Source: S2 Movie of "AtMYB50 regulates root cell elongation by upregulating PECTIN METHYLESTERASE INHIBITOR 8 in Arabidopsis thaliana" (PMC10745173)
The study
The authors examine how UPB1, a transcription factor known to control root growth, relates to MYB50, a transcription factor picked from its candidate target genes, and what MYB50 does in the root. They use inducible lines, live imaging and gene expression analysis.

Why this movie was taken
It follows both proteins in the same living root, in selected nuclei of cortex or epidermal cells in the early differentiation zone. The 6-day-old seedling is a upb1-1 mutant carrying CFP-UPB1 (shown blue), switched on by the drug estradiol (5 µM), and MYB50-GFP (green) under MYB50's own promoter. Propidium iodide stain is red. Single panel, channels merged. Images were taken every 20 min for 5 h of estradiol treatment. Each frame is one plane chosen from a 50-slice z-stack for the sharpest nucleus, so the focal plane can differ between frames. No scale bar or clock is printed.

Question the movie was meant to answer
After UPB1 is induced, do the CFP and GFP signals in the nucleus change over time, and if so how and when?

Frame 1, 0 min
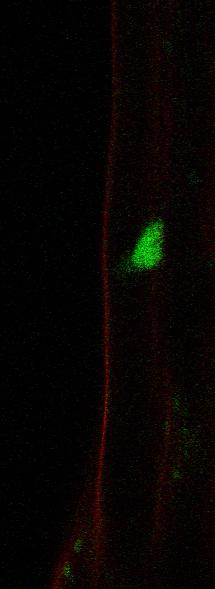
A cell in the outer layers of the root, just entering differentiation, already holds plenty of MYB50 while UPB1 is still undetectable. MYB50-GFP, driven by its own promoter, fills one compact nucleus, as expected for a transcription factor, and no CFP-UPB1 stands out there. The faint GFP haze between this nucleus and the outer wall may be cytoplasmic protein or an out-of-focus part of the nucleus. Propidium iodide marks the root's outer wall strongly and the inner walls weakly, and the nucleus itself does not take up the dye, which suggests an intact plasma membrane. The nucleus lies close to the surface, so the cell is probably epidermal. The weak specks elsewhere could be plastid autofluorescence or other nuclei out of focus.

In earlier work, UPB1, a bHLH factor, repressed peroxidase genes and so shifted the balance of reactive oxygen species that sets where root cells stop dividing and begin to differentiate. The upb1-1 background reduces the native UPB1 contribution, and estradiol should activate the transgene, after which CFP-UPB1 must be transcribed, translated, folded and imported. The experiment asks whether MYB50 then changes in the same nucleus. A fall would fit repression plus protein turnover; a rise would fit activation.

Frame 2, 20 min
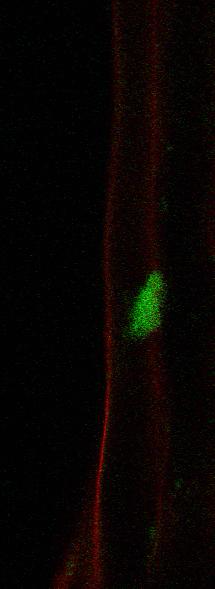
The cell keeps its nuclear store of MYB50 through the first 20 min of estradiol, and UPB1 is still not detectable there. MYB50-GFP still fills the nucleus. It looks slightly dimmer and grainier toward the inner wall, but a different optical plane could explain that, so it is not yet evidence of MYB50 loss. The absence of clear CFP fits the lag expected while the cell makes, folds and imports the protein.

The nucleus now looks longer and narrower, lying obliquely against the inner wall. It has shifted along the root more than the wall features near it, so part of the shift may be true nuclear movement. In other root cells, actin and its motors move and stretch nuclei, and that could be happening here. The faint haze on its outer side is now less distinct, with the nucleus reaching that way, which slightly favours an out-of-focus nuclear lobe over cytoplasmic protein.

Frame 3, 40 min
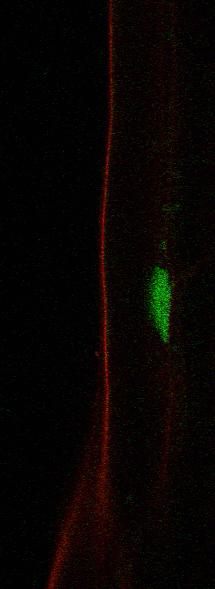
The cell still holds MYB50 in its nucleus after 40 min of estradiol, and CFP-UPB1 has not risen to a detectable level there. So this interval still reports MYB50 largely before any visible UPB1 input, although a little UPB1 below detection could already be present. MYB50-GFP is perhaps slightly dimmer overall, but no more than a new optical plane could cause. It is now fairly even across the nucleus, so the weaker inner side noted at 20 min was probably a plane effect rather than local loss.

The nucleus has become a spindle lying along the root axis against the inner wall. Nuclei often take this form in elongated root cells, where a large vacuole probably presses the nucleus and cytoplasm to the side; rotation or a different slice through it could also contribute. The outer haze is gone, again favouring an out-of-focus lobe. Faint GFP-channel flecks along the inner wall could be thin cytoplasm or plastid autofluorescence.

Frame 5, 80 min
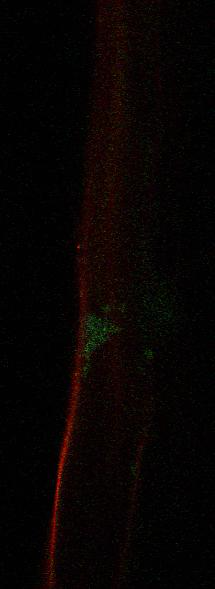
The cell kept MYB50 concentrated in its nucleus until at least 60 min, but by 80 min the only distinct GFP is a much weaker, triangular patch against the outer wall. That fall is too abrupt to read as MYB50 loss: the walls are also blurred and displaced, so the plane has changed, and this may be a different cell's nucleus. A diffuse haze lies farther inward, roughly where the original nucleus was, and could be that nucleus out of focus. If the patch is the same nucleus, it crossed the cell within 20 min, which actin-driven movement might allow.

The patch tapers along the wall and inward, as a nucleus held in cytoplasmic strands might, or as wall-side cytoplasm would. Its CFP is no brighter in absolute terms than before, but for the same GFP brightness it is about one and a half times the background level of the first hour. It may therefore hold the first UPB1 after the synthesis lag, although at this dim level and in a different plane that is only a hint. Repression of MYB50 with rapid turnover remains possible, but unproven here.

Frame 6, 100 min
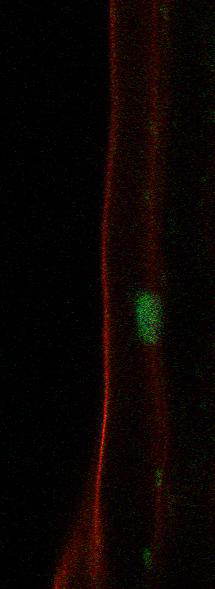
The cell has a substantial nuclear pool of MYB50 at 100 min, so the weak signal at 80 min was not a lasting loss, and UPB1 has begun to build up beside it. The nuclear CFP signal is now about twice its level through the first hour although GFP is lower, so bleed-through from MYB50-GFP cannot explain it. A first detectable UPB1 pool at about an hour and a half suits drug uptake followed by transcription, translation, CFP maturation and import.

MYB50-GFP again fills a compact nucleus against the inner wall, close to where the diffuse haze lay at 80 min. This favours the haze having been this nucleus out of focus, and the wall-side patch a different nucleus or cytoplasm. Rapid resynthesis within 20 min is less likely, since GFP also needs time to mature. Per unit area the GFP is still some 40% below its starting level in a broadly similar plane. As so little UPB1 was present before now, slicing, bleaching or a decline independent of UPB1 may account for much of that difference.

The nucleus is now a blunt oval rather than the spindle of 40 min, through relaxation, rotation or a different slice. The flared surface outside the outer wall, present in the first hour, is back in the plane; it may be a neighbouring epidermal cell or a root-hair base.

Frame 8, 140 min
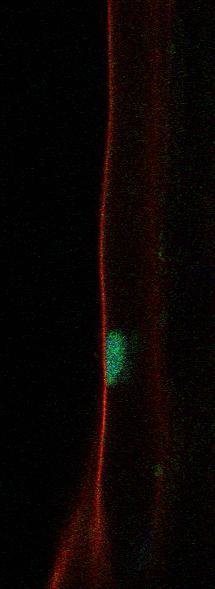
UPB1 has now reached the nucleus in plain amounts. At 120 min CFP-UPB1 already ran through the whole nucleus, brightest where MYB50-GFP was brightest, and by 140 min it was about 60% stronger again. The lag from estradiol to an obvious nuclear pool is thus about two hours, with the build-up starting earlier. MYB50-GFP is at least as bright as at 100 and 120 min, so the two factors share a nucleus without visible MYB50 loss over this interval. CFP bleed-through into the GFP channel could mask a modest fall, though, and the interval is short for repression to show if existing MYB50 is stable.

The nucleus seems to have crossed the cell, from the inner wall at 100 min through a rounded, partway position at 120 min to lie flattened against the outer wall, also shifting along the root. The walls are almost unchanged between 100 and 120 min and stay about as far apart at 140 min, so real movement is likely, although a switch to another cell's nucleus remains possible. In root-hair precursor cells the nucleus goes to the inner side and is then carried along the cell and across to the hair initiation site on the outer side by actin filaments (PMC13596882). This cell could be doing the same, but nothing here identifies it as a hair cell. The sequence also makes a crossing at 80 min more plausible than I allowed.

A faint CFP-like haze farther along may be a second cell inducing UPB1.

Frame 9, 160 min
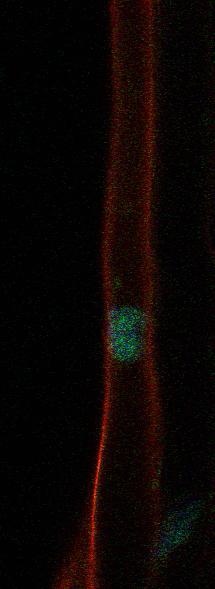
The nucleus now holds UPB1 and MYB50 together across its whole profile, with CFP-UPB1 making up a larger share of the signal than at 140 min, continuing a climb that began by 100 min. MYB50-GFP is about a quarter dimmer per unit area while CFP is almost unchanged, which hints that the balance is tipping through MYB50 as well as UPB1. However, the nucleus presents a broader face in a plane where the walls are softer, so a different slice could explain part of the dimming. A real fall would need MYB50 to turn over quickly as well as be repressed.

The nucleus, flattened against the outer wall at 140 min, now nearly spans the cell. It may have rounded up or moved inward, but a slice nearer its middle would look the same, which weakens my case for a wall-to-wall crossing.

Beyond the inner wall, a neighbouring cell, probably cortical, shows a slender oblique nucleus with both CFP and GFP, so UPB1 induction is not confined to one cell.

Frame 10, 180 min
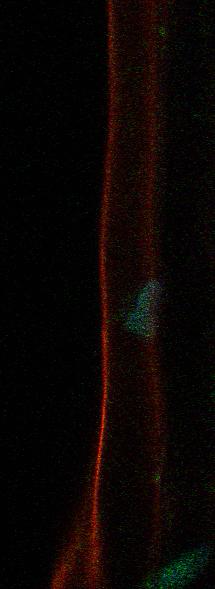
The epidermal nucleus still holds UPB1 and MYB50 together, and its balance is tipping further toward UPB1. Both signals are dimmer than at 160 min, as a shallower slice through the nucleus would make them, yet MYB50-GFP has fallen a little more than CFP-UPB1. The optical plane, judged by the walls, is close to that of 120 min, and against that time MYB50-GFP is down by about 40% while CFP-UPB1 is no lower. A different slice through the nucleus could still contribute, but this strengthens the hint of MYB50 decline.

The neighbouring, probably cortical, nucleus argues against a uniform response. Its MYB50-GFP is brighter than at 160 min while its CFP-UPB1 is about the same, so it holds both proteins but in a proportion that favours MYB50. It may simply be better focused, or be another nucleus. Cells may differ in how strongly they induce UPB1 or how fast they lose MYB50.

The epidermal nucleus now tapers against the inner wall, perhaps drawn out by cytoplasmic strands. It and its neighbour shifted in opposite directions along the root, so drift alone cannot explain both. Its overlap with the wall signal leaves open that it belongs to the cell beneath.

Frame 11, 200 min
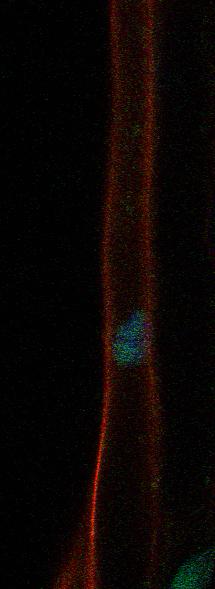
The epidermal nucleus continues to shift toward UPB1. CFP-UPB1 now dominates its middle and tapered end, while MYB50-GFP remains clearest at the blunt end near the outer wall. CFP is about half again as strong as at 180 min while GFP has recovered only slightly, so the change in ratio has lasted two intervals. That fits continued UPB1 synthesis with MYB50 no longer fully replaced, but UPB1 accumulation alone could also tip the ratio, and total MYB50 cannot be measured from one plane. The patchiness might reflect different distributions of the two proteins within the nucleus, though at this signal level it could be noise.

The nucleus now lies between the two walls, which favours the epidermal cell over the cell beneath, the doubt I left open at 180 min. It kept its tapered form but sits farther along the root, so it may still be moving. The neighbouring, probably cortical, nucleus, partly out of view, remains MYB50-rich. It does contain UPB1, but at about half the CFP-to-GFP proportion of the epidermal nucleus, so the cells still differ.

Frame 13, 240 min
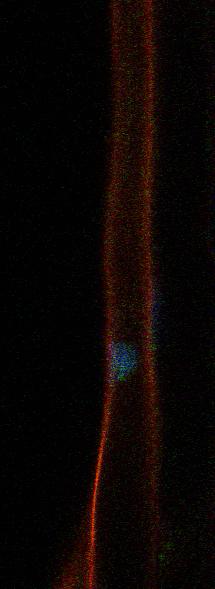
The epidermal nucleus is now dominated by UPB1, with MYB50 reduced to a weaker share, strongest as a small patch at one end. The path there was uneven: at 220 min both signals brightened in a larger profile although the walls lay in the same plane as at 200 min. Part of the earlier dimming therefore probably came from how the nucleus was cut rather than from protein loss. By 240 min MYB50-GFP had dropped by about a quarter and CFP-UPB1 by less. A shallower slice should weaken both, so this again fits MYB50 falling as UPB1 persists, through repression plus turnover; GFP bleaching faster than CFP could contribute.

The nucleus moved to the outer wall and farther along the root by 220 min, then partly back as a smaller, rounder profile. The walls hardly shifted from 200 to 240 min, so drift does not explain it. Such back-and-forth would suit actin-driven movement, though slice choice affects the shape.

The MYB50-rich, probably cortical nucleus was still bright at 220 min but has left only faint flecks, too abrupt a loss to read as degradation. A faint CFP-rich haze just beneath the inner wall may be another cell expressing UPB1.

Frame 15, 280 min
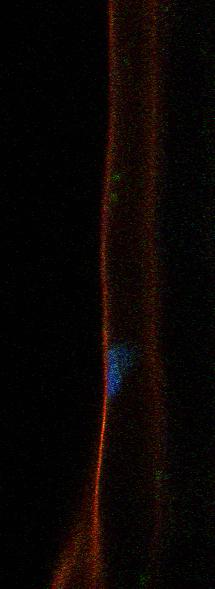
The epidermal nucleus has become mainly a UPB1 nucleus, with MYB50 a low remainder. At 260 min CFP-UPB1 rose again while MYB50-GFP stayed at its 240 min level and its richer patch had gone. By 280 min CFP had become stronger along the outer wall, though not on average, and GFP was again hardly changed, at about a third of its starting brightness. MYB50 thus seems to have settled at a low level rather than to be still falling.

The loss is best seen by comparing matching planes: the walls look almost as they did at 100 min, and since then nuclear GFP per unit area has roughly halved while CFP has risen about two and a half times. Opposite changes in one nucleus are hard to produce by refocusing alone, so this is the best support yet for real MYB50 loss. UPB1 probably reduces MYB50 transcription, directly or through other factors, while existing MYB50 is degraded. Selective GFP bleaching remains possible, and some of the residual GFP signal could be CFP bleed-through.

The nucleus was a teardrop at 260 min, then lay along the outer wall with a fainter lobe reaching inward, consistent with reshaping by cytoplasmic strands or a different slice. Small GFP-channel flecks elsewhere in the cell may be plastid autofluorescence, so they cannot settle the bleaching question.

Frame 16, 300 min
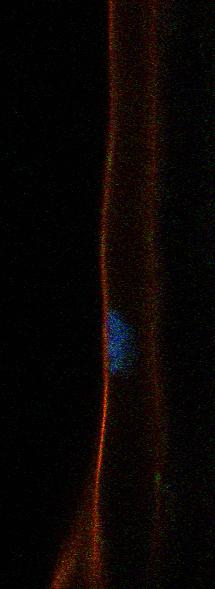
The epidermal nucleus ends the five hours as a nucleus dominated by UPB1, with MYB50 low but not gone. It now shows a fuller, dome-shaped profile against the outer wall, yet MYB50-GFP stays at about 30% of its starting brightness and does not return with the larger area, as it did at 220 min. That makes a shallow slice a weaker explanation for the loss. CFP-UPB1 is about as strong per unit area as at 280 min, so UPB1 may be nearing a plateau, where synthesis balances turnover. MYB50 has also been nearly level since 240 min, so the remaining GFP could be stable protein, continued low synthesis, or CFP bleed-through.

The nucleus has moved about a third of its length along the root, away from the flared surface, while the walls stayed put, so this is probably active movement. The faint inner lobe has merged into the dome.

Over the whole movie, UPB1 became detectable at roughly 80 to 100 min, shared the nucleus with MYB50, then overtook it as MYB50 declined. That order fits repression plus MYB50 turnover, but without an uninduced control here, bleaching or a switch between nuclei remains possible.

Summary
UPB1 is a transcription factor switched on here by estradiol, and MYB50 is a possible target expressed from its own promoter; both act in the nucleus. From 0 to 60 min the probably epidermal cell held abundant nuclear MYB50-GFP and no detectable CFP-UPB1. The dip at 80 min was mostly a focus or nucleus change, since MYB50 was much stronger again at 100 min, although some 40% below its start. CFP hinted at rising at 80 min, was about twice its baseline by 100 min and was plain by 140 min, a lag that suits transcription, translation, CFP maturation and import. The nucleus then held both proteins. From 160 to 240 min the balance moved unevenly toward UPB1, and from 240 to 300 min MYB50 stayed at about a third of its starting brightness beside strong UPB1. The likely mechanism is reduced MYB50 transcription combined with turnover of existing protein, though the movie shows neither directly. Throughout, the nucleus changed shape and position, and propidium iodide stayed at the walls, suggesting that the cell remained intact.

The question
Yes, both signals change, in opposite directions. CFP-UPB1 rises from undetectable (0 to 60 min) through about twice baseline (100 min) to plain at 140 min. It equals or exceeds GFP from 200 min and reaches more than five times baseline at 300 min. MYB50-GFP weakens unevenly, is still bright at 140 min, drops mainly between 140 and 240 min, then levels off at roughly 30% of its start; it is reduced, not gone. The best evidence is that the walls show nearly the same plane at 100, 120, 280 and 300 min, yet nuclear GFP per unit area about halves while CFP rises more than twofold. The movie answers partly: the sequence is clear, but its cause is not. Some GFP decline preceded strong UPB1. Single chosen planes, possible switches between nuclei, GFP bleaching, channel overlap and the lack of an uninduced control prevent a firm conclusion that UPB1 lowers MYB50. The study's other movie is also estradiol-treated, so it cannot serve as that control; there CFP spreads to more and more nuclei while some MYB50-GFP nuclei remain visible.

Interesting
1. The nucleus repeatedly changes shape and moves along and probably across the cell while the walls stay put. In root-hair precursor cells the nucleus first goes to the inner side, then actin filaments carry it to the outer initiation site (PMC13596882); this cell's inner-to-outer shift resembles that, but its hair-cell identity is a guess. I am fairly sure that it moves, moderately sure that it crosses the cell, because another nucleus may have been chosen. Full z-stacks with a nuclear marker, with and without latrunculin B, would test this.

2. A neighbouring, probably cortical, nucleus contained UPB1 too, but at 200 min its CFP-to-GFP proportion was only about half that of the epidermal nucleus. Its MYB50-GFP did not fall from 180 to 220 min, which argues weakly against uniform bleaching. Cells may differ in estradiol uptake, transgene induction or MYB50 stability. My confidence is low to moderate, since this nucleus was not reliably tracked. Measuring both proteins in many tracked nuclei by cell type would test it.

3. MYB50 persisted with visible UPB1 for about an hour before clearly fading, then levelled off. The delay could reflect MYB50 protein lifetime or an indirect regulatory step, and the remainder a stable pool or continued low synthesis. I am moderately sure of the delay, less sure of the plateau because some residual GFP could be CFP bleed-through. Comparing MYB50 transcript levels with GFP decay under cycloheximide, alongside uninduced bleaching and CFP-only controls, could separate these.

